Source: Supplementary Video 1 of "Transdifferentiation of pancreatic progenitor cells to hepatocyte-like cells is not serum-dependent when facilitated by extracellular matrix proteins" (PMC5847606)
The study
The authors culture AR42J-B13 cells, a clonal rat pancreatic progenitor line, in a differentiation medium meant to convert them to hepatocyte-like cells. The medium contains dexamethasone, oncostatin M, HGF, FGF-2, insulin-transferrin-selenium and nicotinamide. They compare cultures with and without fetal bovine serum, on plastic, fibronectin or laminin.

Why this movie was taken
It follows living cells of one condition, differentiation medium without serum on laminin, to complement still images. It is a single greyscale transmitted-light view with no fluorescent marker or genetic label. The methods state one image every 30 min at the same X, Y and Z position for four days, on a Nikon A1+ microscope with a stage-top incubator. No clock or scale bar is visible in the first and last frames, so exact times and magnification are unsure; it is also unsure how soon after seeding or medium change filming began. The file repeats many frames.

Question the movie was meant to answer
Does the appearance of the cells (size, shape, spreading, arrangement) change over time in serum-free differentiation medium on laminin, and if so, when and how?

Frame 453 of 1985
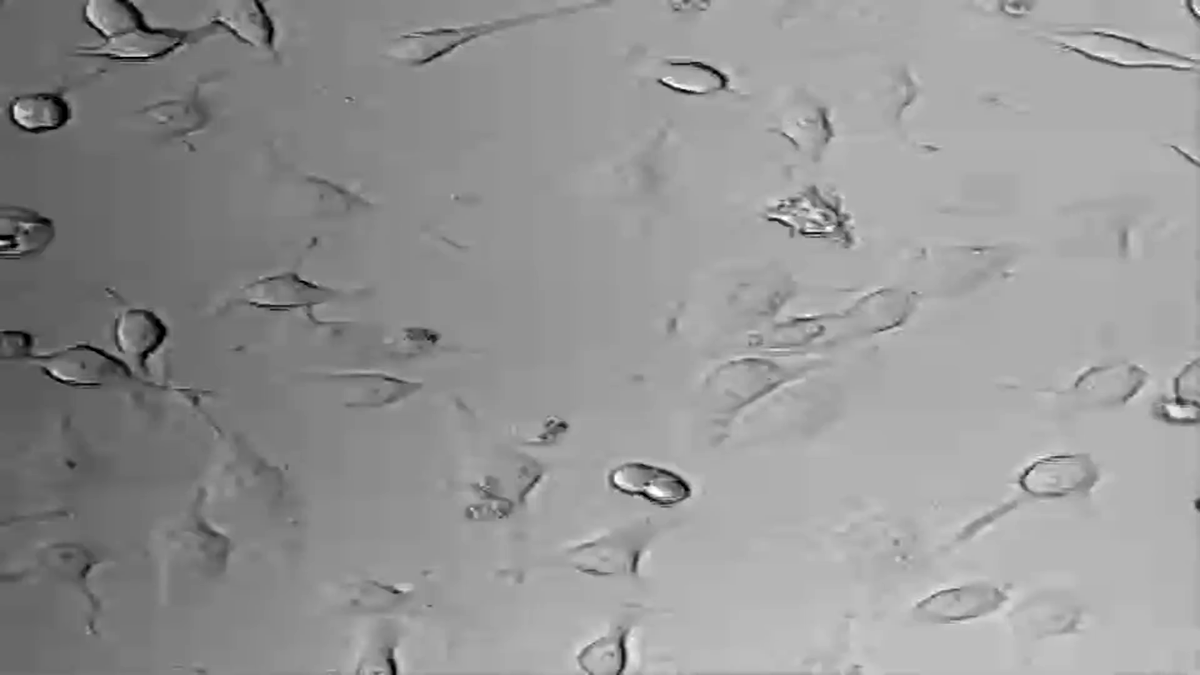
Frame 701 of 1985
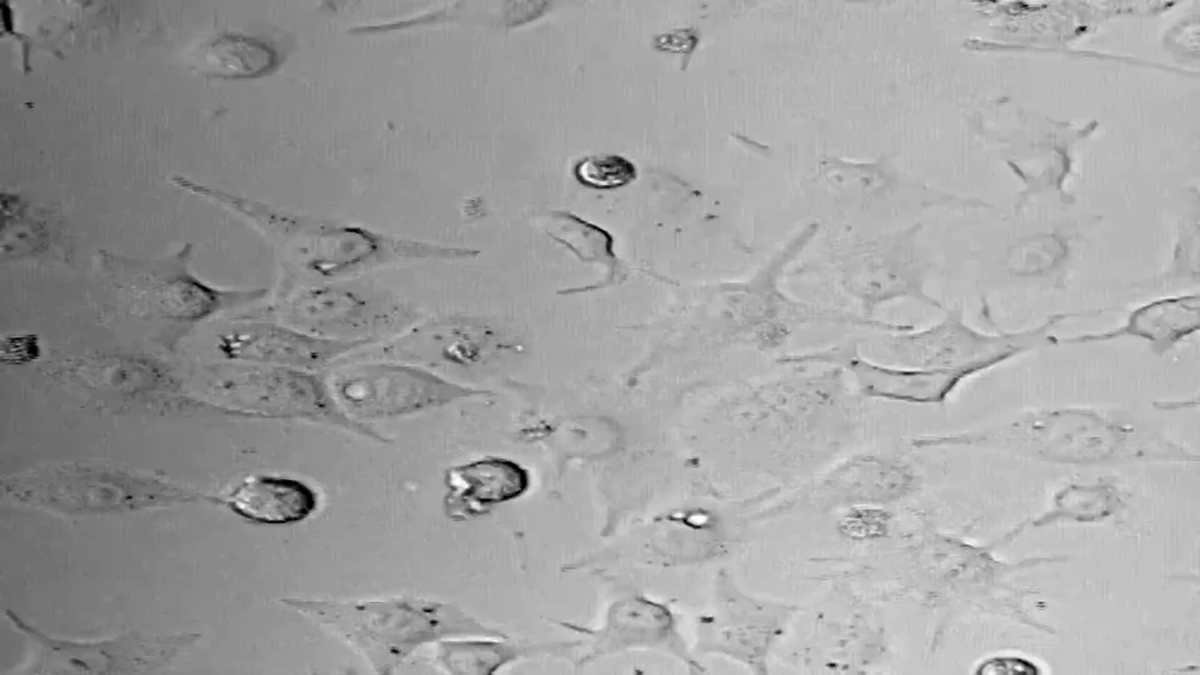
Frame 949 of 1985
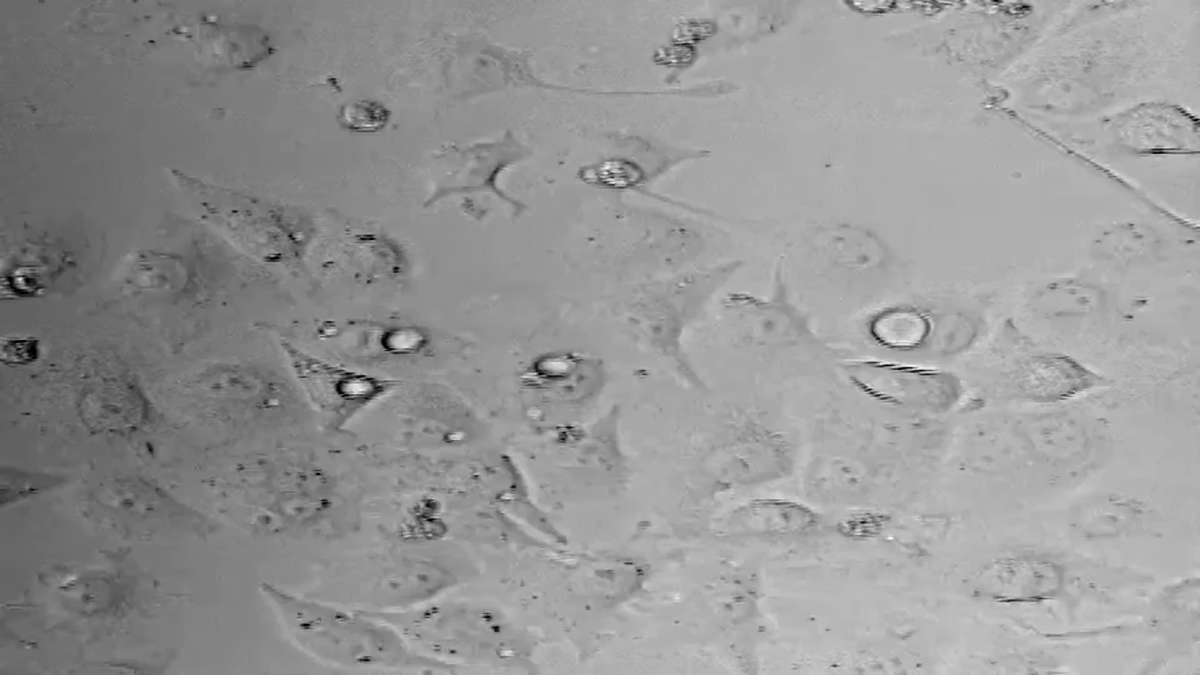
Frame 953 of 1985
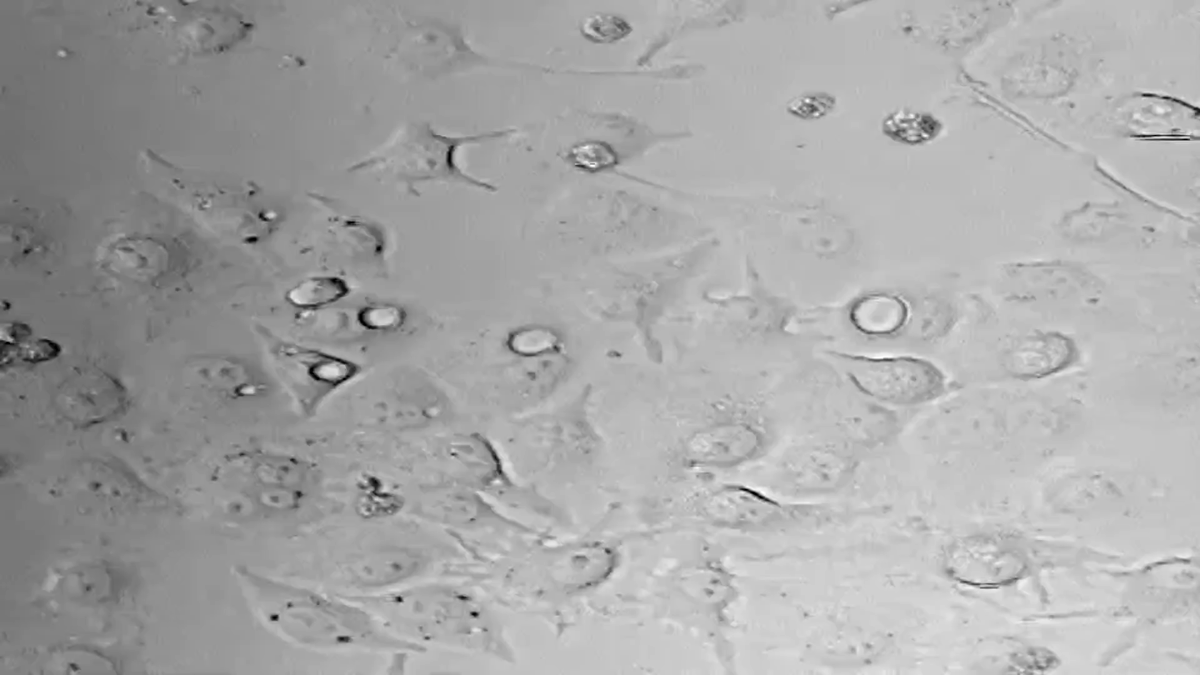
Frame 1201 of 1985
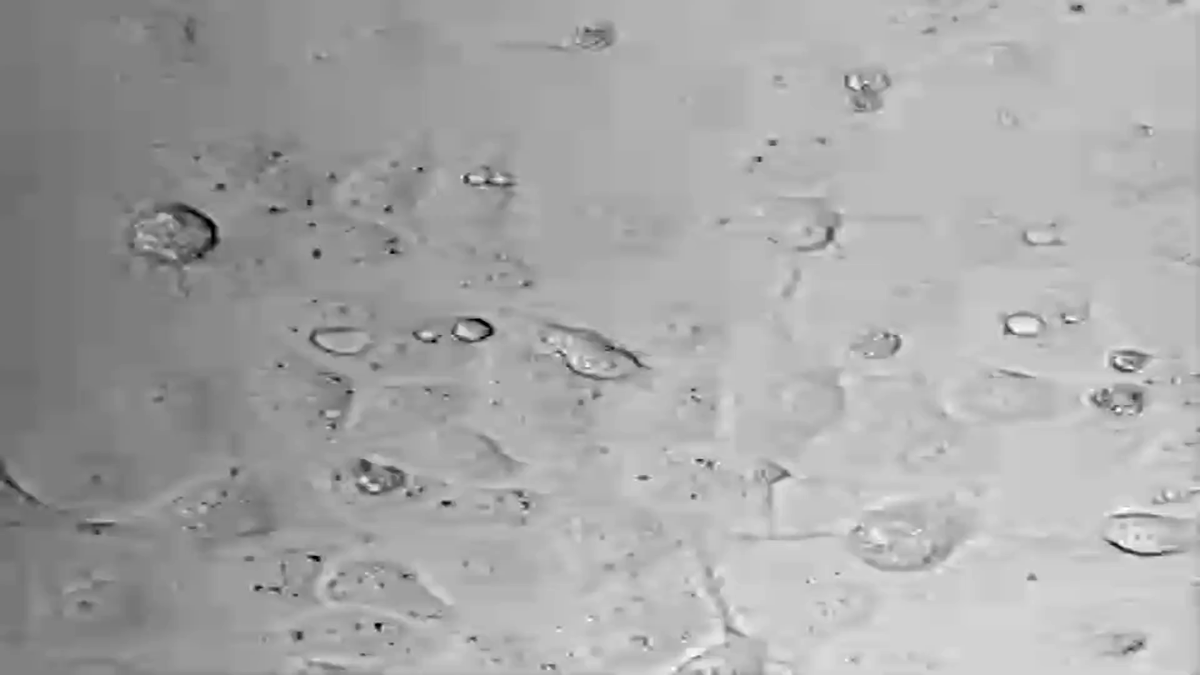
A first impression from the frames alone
A flat cell rounds, becomes ragged and re-spreads as one sheet containing two or more nuclei. Seen: the cell is flat at 681, round at 701 and ragged at 737, then a broad sheet at 794. Two or more ringed nuclei lie in that area without a visible border at 949-953, and two are still close together at 1078-1134. Established: hepatocytes become binucleate by incomplete cytokinesis, and treated B13 cultures contain binucleate cells. Inference: this could be a live view of how such cells arise, or mitotic slippage giving several micronuclei.

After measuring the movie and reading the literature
Failed divisions probably leave cells with several nuclei
In one field of rat pancreatic cells kept in a liver-inducing medium, 3 of 9 followed cells rounded up as if to divide but spread again looking like one cell, with two nuclei in two of them and three in the third.

What could not be tested comes first: no membrane or DNA marker, no undifferentiated control and no second movie. The cause of the event and its link to liver identity are therefore untested.

The source paper says that AR42J-B13 cells become multinucleate in some cases by day 4, not how. The movie repeats each image about ten times, which fits 30-min imaging. The flat lower-left cell has one unusually large nuclear outline at frames 641-677. It is round for three images from 693, about 1-1.5 h, ragged from 721, and a continuous sheet by 769. Three small ringed nuclei are seen at 777 and 837, inside an outline of about the same area as before (hand-drawn). The first reader's observation is confirmed. The later window, 949-1134, is weaker because neighbours crowd in and often only two nuclei are clear.

I followed nine roundings in this field, hand-picked between about 629 and 950. Five ended as two cells, two of these less clearly; three ended as one sheet; one was unclear. The second sheet, x1060, had one nucleus before, formed two blebbing halves, became one outline again and then had two nuclear regions. The third, x770, most likely had one nucleus before and had two afterwards.

I then tested for borders between nuclei. Two clear splits gave contrasts of 53-107. The two binucleate sheets gave 8-24, and two of the three focal pairs 9-27. Two results go against a simple reading: the third focal pair gave 32-43, on a line through dark granules, and one division I had scored as a split gave only 12-15. So a faint border can be missed, and I lowered the probability. Rounded-cell size also failed to set the focal cell apart.

The best explanation is mitosis without completed cytokinesis: 0.72 for the focal cell, 0.85 for at least one of the three. Three similar nuclei hint at a multipolar or polyploid division, which is inference. Slippage (0.13) and a hidden border (0.12) remain. Ordinary hepatocyte-style binucleation suits the other two cells better than the focal one.

The kind of event is known: human hepatocyte organoids regress furrows, and their polyploid divisions give two to four nuclei; a mouse hepatocyte line fails cytokinesis under TGFbeta1. I found no live account in B13 cells in eight searches of open papers (31 include these). What is new is the setting only. All figures and the supplement show the end state at most. Modest interest: a repeat with H2B and membrane reporters, next to undifferentiated cells, would settle it.

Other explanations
1. Mitotic slippage with several nuclei re-forming (focal 0.13): no furrow was seen there. Against: only ~1-1.5 h rounded, ragged blebbing exit, fairly even nuclei. Cannot be excluded without DNA label. In x1060 the constriction at 849-869 speaks against it.
2. Completed division with an invisible border (focal 0.12; raised after): x100,y480 shows that a border can score as low as the sheets, and pair A-C is intermediate. Against: three nuclei, one perimeter, and total area about that of the mother, though area is conserved in real division too, so area alone does not decide.
3. A neighbour's nucleus arriving (0.03): three rings are already inside at 769-777, with open ground at left and below.
4. Mother already multinucleate (0.2, compatible with the best explanation): nuclear outline unclear at 569-585, single and large at 641-677. For x1060 a single nucleus is clear beforehand.
5. Splice, blur or injury (<0.05): the sequence spans many distinct images and the cell recovers.

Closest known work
Nearest: PMC11090133 (opened in passages): human hepatocyte organoids, furrow regression gives binucleate cells, and binucleate (polyploid) cells entering M phase give two, three or four nuclei. Same: outcome classes. Differs: true hepatocytes, human, 3D, fluorescent markers.
PMC5125678 (opened in passages): DIC time-lapse of a mouse hepatocyte line; TGFbeta1 causes furrow regression. Same: transmitted-light view of one binucleate product. Differs: cell type and inducer; it had an untreated control.
Left as new: only the setting, AR42J-B13 cells in serum-free differentiation medium on laminin, with 3 of 9 followed events.
PMC2965100, PMC4782989, PMC6594595, B13 papers opened in passages: no passage on failed division; the last calls the converted cells non-replicative. PMC5293263, PMC9957731 and PMC3208627: abstract openings only.

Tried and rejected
Rounded-cell size by threshold: took in halos and neighbours; focal ~4,600-5,000 px2 was no larger than two cells scored as splits (5,000-6,800), so it gives no support to a larger rounded mother. Border contrast: two clear splits score high, but one scored split (x100,y480) is as low as the sheets and focal pair A-C is intermediate; it supports but does not prove one cytoplasm. Following the focal nuclei beyond ~1150: identity uncertain. Second rounding at 1277-1329 as re-entry of the same cell: outcome and identity unclear, not used. Splicing or repeats: rejected.

